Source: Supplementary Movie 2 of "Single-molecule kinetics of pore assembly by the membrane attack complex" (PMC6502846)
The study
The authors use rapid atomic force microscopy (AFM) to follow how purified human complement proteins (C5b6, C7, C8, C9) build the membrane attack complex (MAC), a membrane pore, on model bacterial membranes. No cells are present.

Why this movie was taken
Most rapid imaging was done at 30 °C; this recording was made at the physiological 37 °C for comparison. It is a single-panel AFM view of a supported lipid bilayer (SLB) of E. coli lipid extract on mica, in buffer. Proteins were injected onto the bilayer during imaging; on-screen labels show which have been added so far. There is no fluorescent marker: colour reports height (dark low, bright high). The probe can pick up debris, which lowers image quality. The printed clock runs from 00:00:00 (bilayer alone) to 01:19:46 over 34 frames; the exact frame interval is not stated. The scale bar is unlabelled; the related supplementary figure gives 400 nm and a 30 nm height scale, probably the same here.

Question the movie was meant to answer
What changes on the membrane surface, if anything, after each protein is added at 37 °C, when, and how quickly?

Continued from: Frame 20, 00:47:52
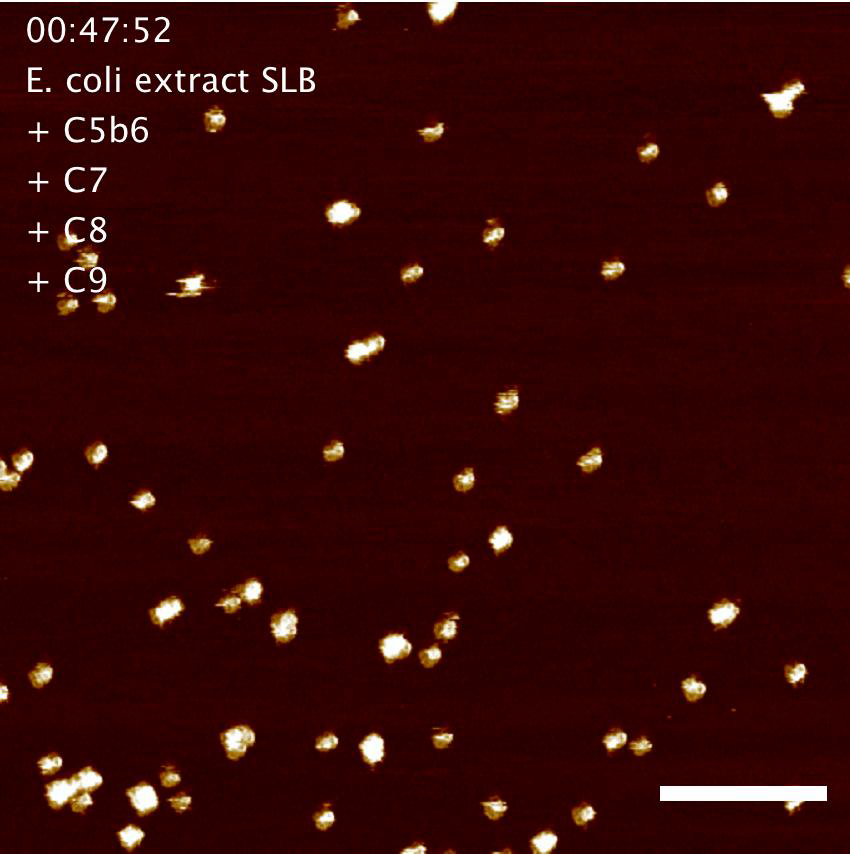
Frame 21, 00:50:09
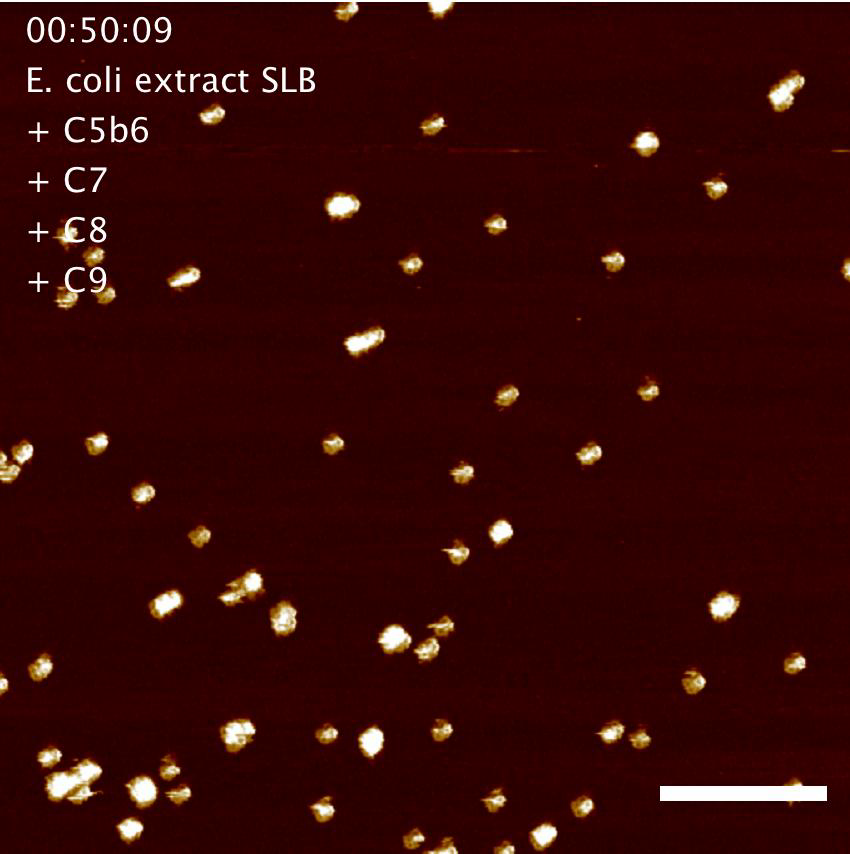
C9 assembly has resumed after the one-scan pause, more than 27 minutes after C9 was labelled. To the right of centre, on bilayer that was bare at 00:47:52, a compact deposit has reached the size of nearby single MACs within 2 min 17 s. No neighbouring deposit vanished, so it is probably a late-starting pore rather than relocated material. Competent C5b-8 and free C9 therefore probably both remain, with initiation still setting the pace.

A previously small pore in the upper right is now clearly taller and broader. It may have gained a second MAC, but a streak along the same scan lines makes material dropped by the probe equally plausible.

The thinned cluster right of the C9 label is again compact and two-lobed, so its streaking was more likely motion or poor tracking than loose material, correcting my last note. Most other assemblies hold their places and sizes, as stable insertion predicts, and the lipid between them remains flat.

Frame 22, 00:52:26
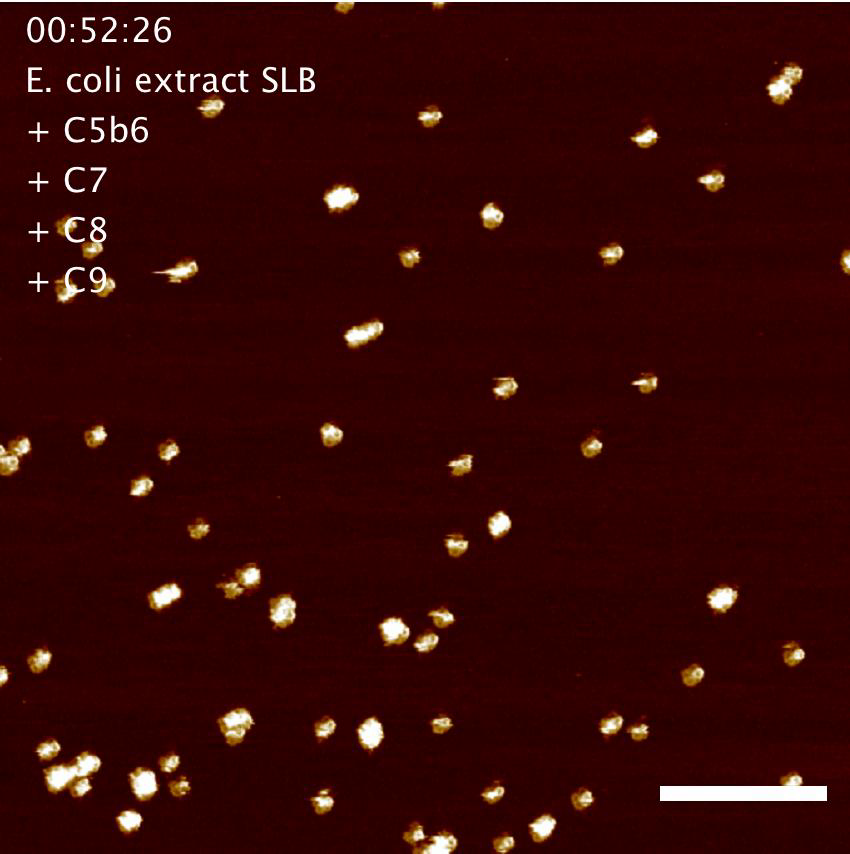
C9 assembly continues almost 30 minutes after C9 was labelled. One compact deposit, with a hint of a central dip, has appeared on formerly bare bilayer near the left-edge group, just above an older pore. Reaching single-MAC size within 2 min 17 s again fits slow initiation followed by rapid growth. However, a two-lobed deposit right of centre lost its left part at nearly the same scan line, so transfer by the probe, about 1 µm away if the bar is 400 nm, can't be excluded.

Two established small deposits, one left of centre and one above the centre, are broader and taller. The first shows two dips, so a second MAC may have joined it, although transferred material or probe contrast could also explain these changes.

The pore in the upper right has lost the bulk it gained last scan, so that gain was probably loosely attached material, not a second inserted MAC. Most other assemblies hold their positions, as inserted pores should, and the lipid between them stays flat.

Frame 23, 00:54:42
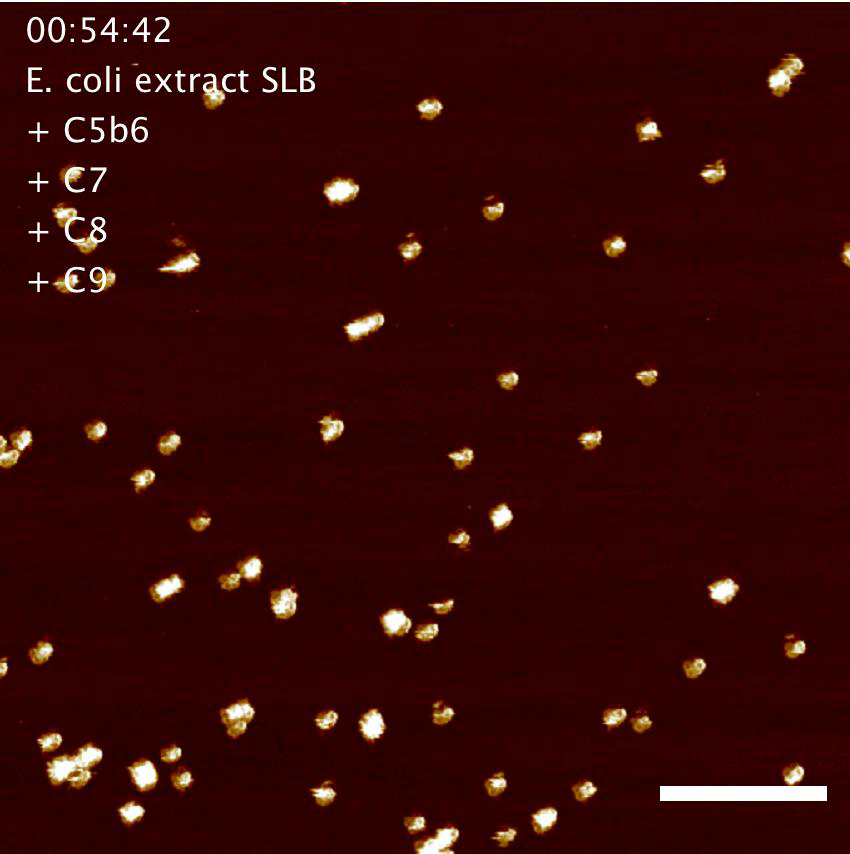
C9 probably starts one more assembly about 32 minutes after it was labelled, while most existing pores simply persist. The new deposit lies just left of the C7 label on bilayer that looked bare at 00:52:26, and drift doesn't explain it. The text partly hides it, so I can't tell whether it is a complete ring. The site below it, beside the C8 label, also looks fuller, possibly from added C9, but is partly hidden too.

The deposit above the centre that broadened last scan has shrunk again, so that gain was probably loose material or probe contrast, not a second MAC. The one left of centre is still broad but ragged, leaving its second MAC unproven. The late starter near the left-edge group has stayed in place, as expected of an inserted pore, although transfer remains possible.

The pore above the small one by the lower central cluster is now a thin trace. Such traces have recovered before, so motion or poor tracking is likelier than disassembly. The surrounding lipid remains flat.

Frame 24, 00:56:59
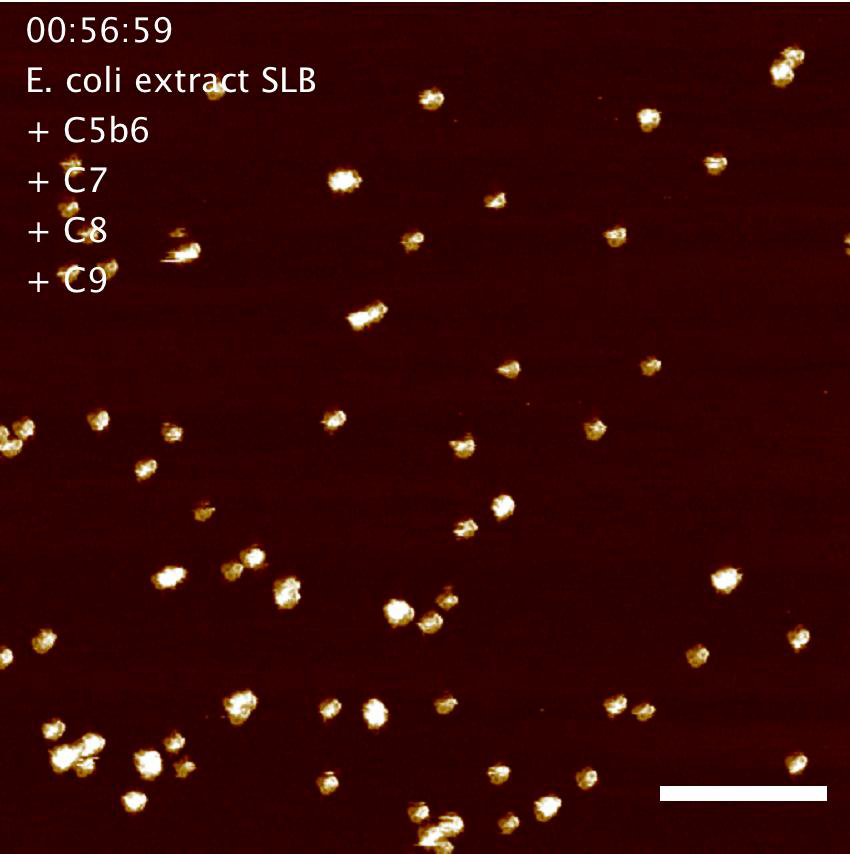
C9 assembly has paused again: no new deposit has risen on previously bare bilayer about 34 minutes after C9 was labelled, once the shared drift is allowed for. With starts this infrequent, one empty scan can't distinguish exhausted C5b-8 or C9 from chance.

The pore above the small one by the lower central cluster has returned from a thin trace to a compact deposit in the same place relative to its neighbours. It therefore hadn't disassembled, and motion or poor tracking is the better explanation. The broad deposit left of centre has shrunk to about single-MAC size, so its suspected second MAC was probably loose material or probe contrast. The site beside the C8 label has likewise lost its extra fullness, weakening the case for added C9 there.

The late starter near the C7 label persists, though streaked and still partly hidden, which favours a real deposit but doesn't establish a complete ring. Other assemblies hold their relative positions, consistent with stable insertion, and the lipid between them stays flat.

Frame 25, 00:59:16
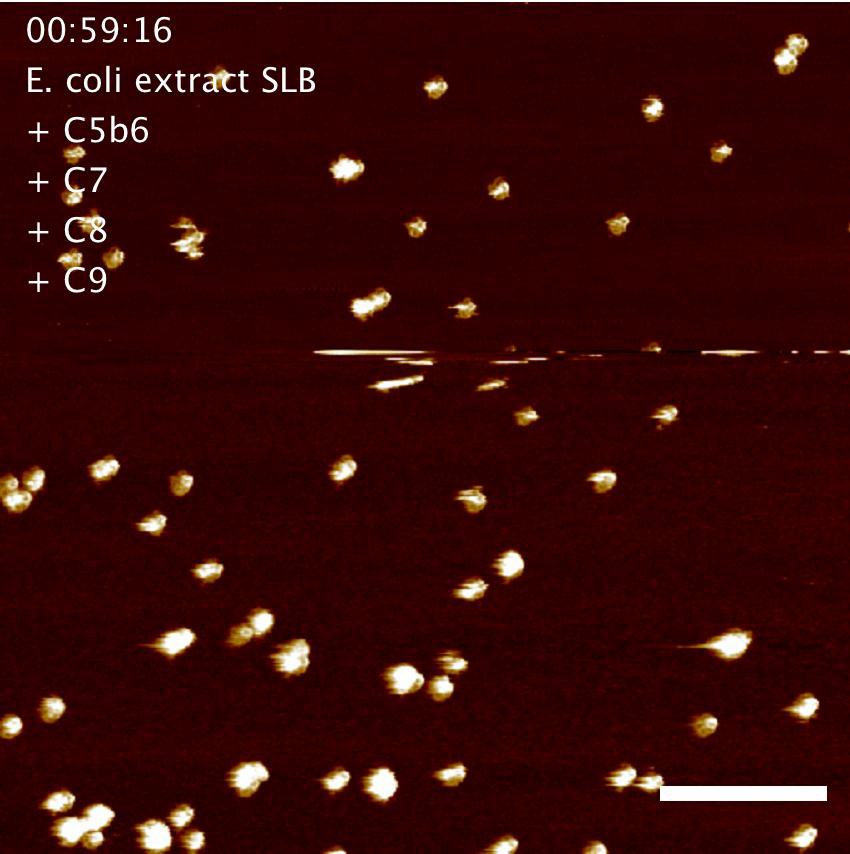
C9 probably starts another assembly more than 36 minutes after it was labelled, ending the one-scan pause. A small deposit of single-MAC size, too streaked to show a ring, has appeared right of the elongated upper-central cluster, on bilayer that was bare at 00:56:59. It seems to be recorded twice, on either side of a mid-scan jump, each time at the same spacing from that cluster, so it is unlikely to be scan noise. No neighbour vanished to supply it. At least some competent C5b-8 and C9 therefore probably remained.

The late starter near the C7 label is now compact and less hidden, favouring an inserted assembly. The cluster right of the C8 label is again broken into streaky parts, as loosely held or mobile complexes would be.

The jump displaced the lower field and pushed the lowest sites out of view, so their absence is not disassembly. Broader, taller deposits below it share trailing edges, pointing to poorer tracking rather than C9 addition. Neighbouring pores keep their arrangement and the bilayer shows no holes.

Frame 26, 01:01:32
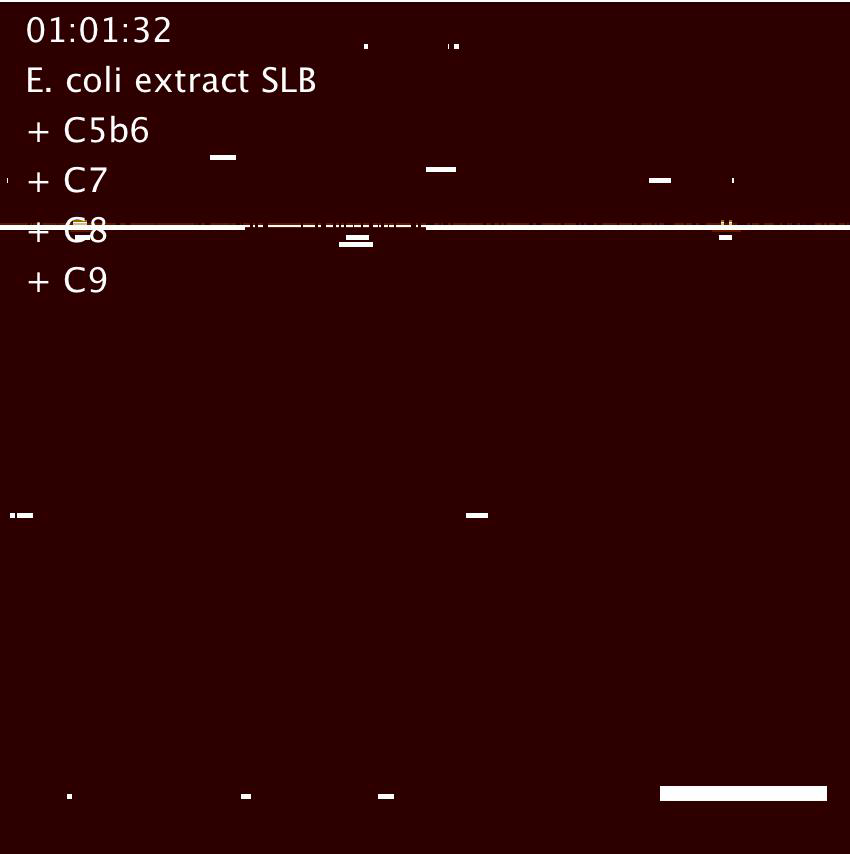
The MACs probably remain in the membrane, but this scan failed to record them, so it can't show whether C9 started any new assemblies. Nearly every deposit vanishes at once, and the bilayer loses even its fine texture, as expected if the probe stopped tracking the surface. Simultaneous loss of all the pores would be implausible, because completed MACs are transmembrane β-barrels that other work finds very stable.

The few short traces left support persistence. Allowing for drift, and for last scan's mid-frame jump, many match known sites: several in the upper field keep the spacing of earlier single deposits, and others fall near the left-edge group and the larger lower clusters. The probe was probably catching only the tops of some assemblies. Traces this thin can't confirm rings or sizes.

The late starter beside the elongated upper-central cluster therefore remains untested, and the blank areas say nothing about bilayer integrity.

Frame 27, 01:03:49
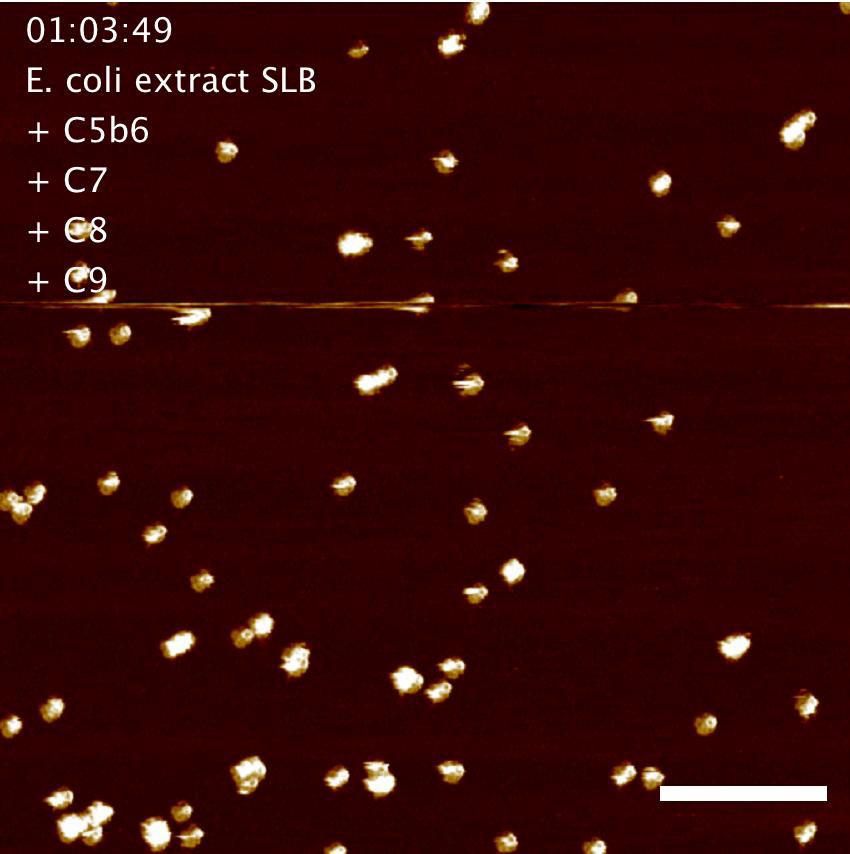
C9 has started at least one more assembly during the interval that includes the failed scan. A compact deposit of single-MAC size now stands to the right of the tall upper-central cluster, on bilayer that was bare at 00:59:16. No neighbour has vanished to supply it, so it is probably a late-starting MAC, about 36 to 41 minutes after C9 was labelled. Its own rise went unrecorded.

The other MACs stayed in the membrane, and their return confirms that the blank was lost probe tracking, not disassembly. Nearly all the short traces at 01:01:32 now coincide, within small drift, with full deposits. Complexes that return in place are firmly anchored, as expected of β-barrels that span the bilayer.

Several deposits again show a central hole, including the small pore next to a taller deposit left of centre and both pores beside the lower central cluster. Many share a ring with a lobe on the same side, so single MACs may still look paired.

A deposit also lies right of the elongated upper-central cluster, so that late starter probably persisted. The bilayer between sites is flat again, with no holes, so this many pores has not visibly disrupted it.

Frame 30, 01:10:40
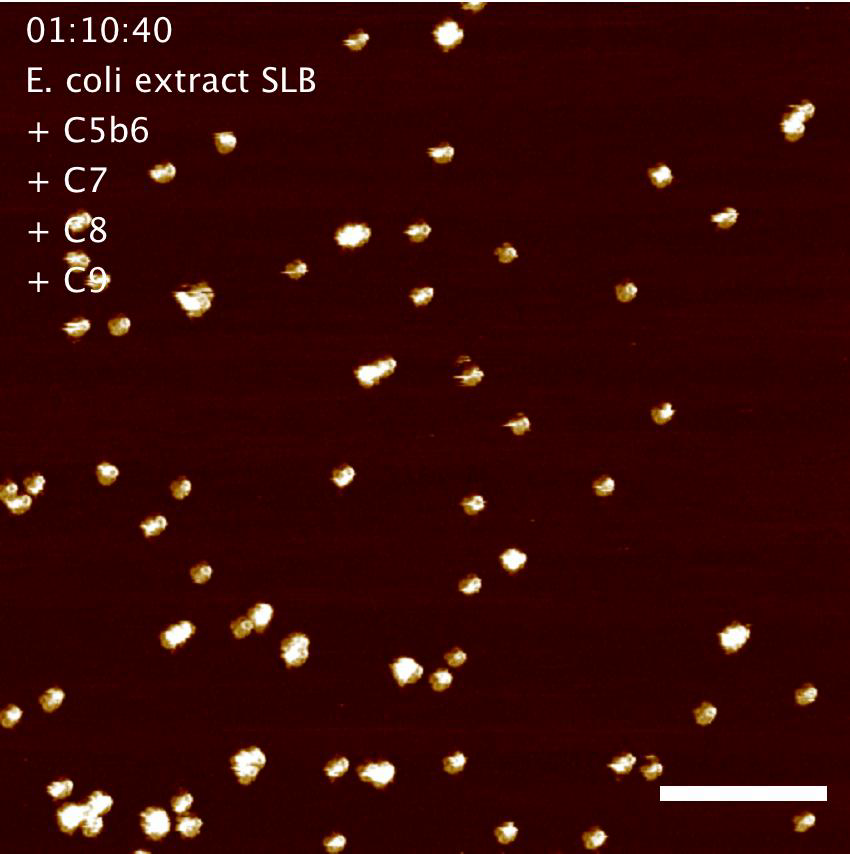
C9 is still starting assemblies about 45 minutes after it was labelled. Two compact deposits, one right of the C7 label and one between the cluster right of the C9 label and the tall cluster to its right, rose within a single scan on bilayer that was still bare at 01:06:06. Both stood at single-MAC size by 01:08:23, and neither has clearly enlarged since, as expected if slow initiation gives way to fast C9 addition that stops when a ring closes. Central dips are hinted at, but closure isn't resolved. No neighbour vanished and no disturbance crosses them, so assembly is likelier than relocation.

The cluster right of the C9 label returned broad, split, then partly rejoined, so it probably contains mobile or loosely held units. One lower cluster also changed from stacked to side-by-side lobes, perhaps by rearrangement. Nearly all other pores keep their positions apart from shared drift, and the lipid between them remains flat.

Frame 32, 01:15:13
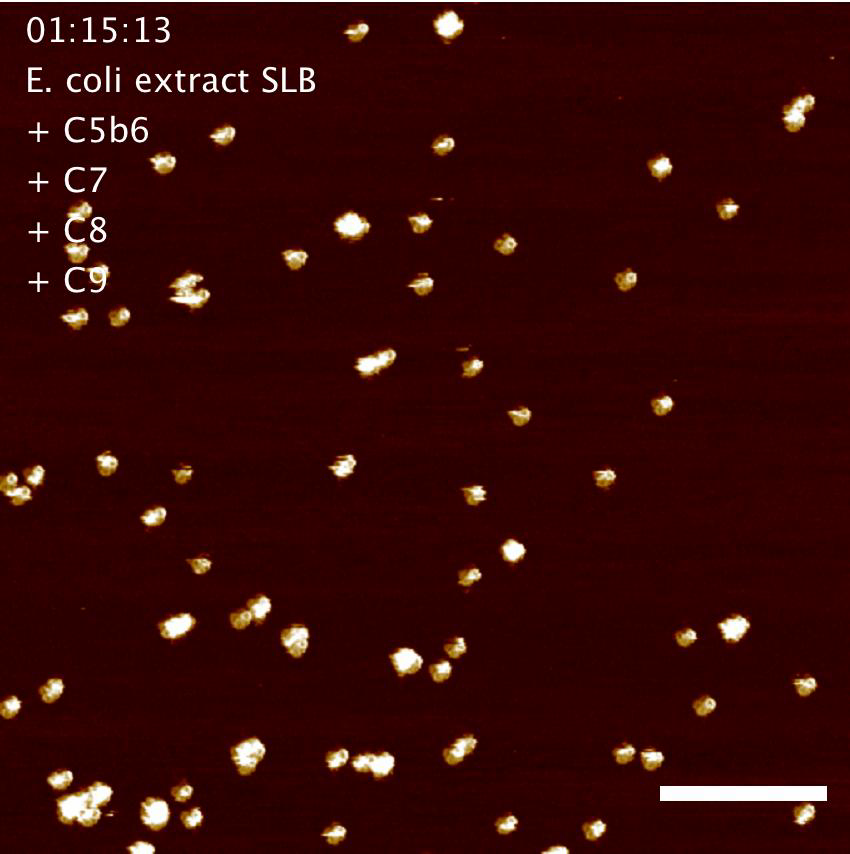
C9 is probably still starting assemblies more than 52 minutes after it was labelled. On bilayer bare at 01:10:40, just left of the tall cluster near the right edge, a thin streak appeared by 01:12:56. By 01:15:13 a compact deposit of single-MAC size, with a hint of a central dip, occupied that site. The streak could be a mobile precursor slowed as C9 added, or material moved by the probe, since faint specks lay along nearby scan lines. No neighbouring deposit vanished, and the compact form favours a late MAC.

A small deposit at the bottom centre has become two-lobed since 01:12:56. It may have gained a second MAC beside the first, but earlier gains like this reversed, so one scan does not settle it. The cluster right of the C9 label has split again, further evidence that its units are mobile or loosely held.

Most other assemblies keep their relative positions, as inserted pores should, and the lipid between them stays flat.

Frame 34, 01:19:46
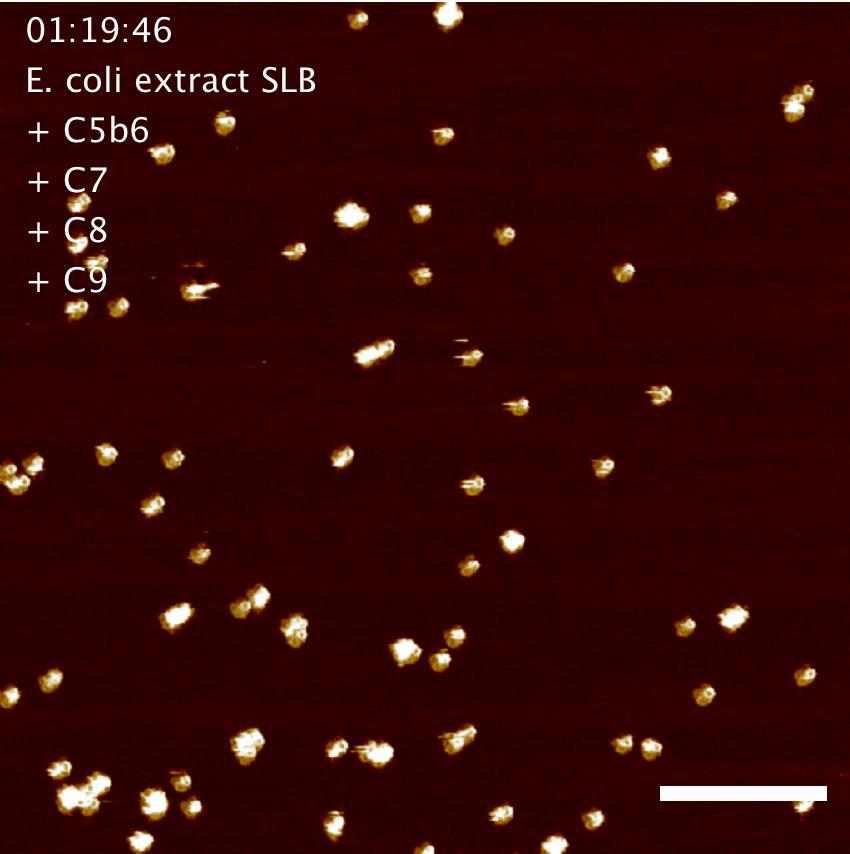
C9 starts no new assembly on bare bilayer over the last two scans, about 57 minutes after it was labelled; the new partial deposit at the lower edge is entering with drift. Earlier pauses ended, so this doesn't prove that C5b-8 or C9 is exhausted. The late starter beside the tall cluster near the right edge persists through both scans, supporting an inserted MAC over swept debris. The two-lobed deposit near bottom centre also keeps its outline, making a second MAC there more credible.

Most assemblies hold their arrangement, but one between the left-edge group and the centre moved about 25 nm relative to its neighbours, then stayed, so inserted complexes may have slight mobility. The cluster right of the C9 label became compact, then streaked, confirming mobile or poorly tracked units.

At 37 °C, then, C9 builds ring-like deposits singly, each rising within about one scan but starting over tens of minutes, without visible bilayer breakdown between them.

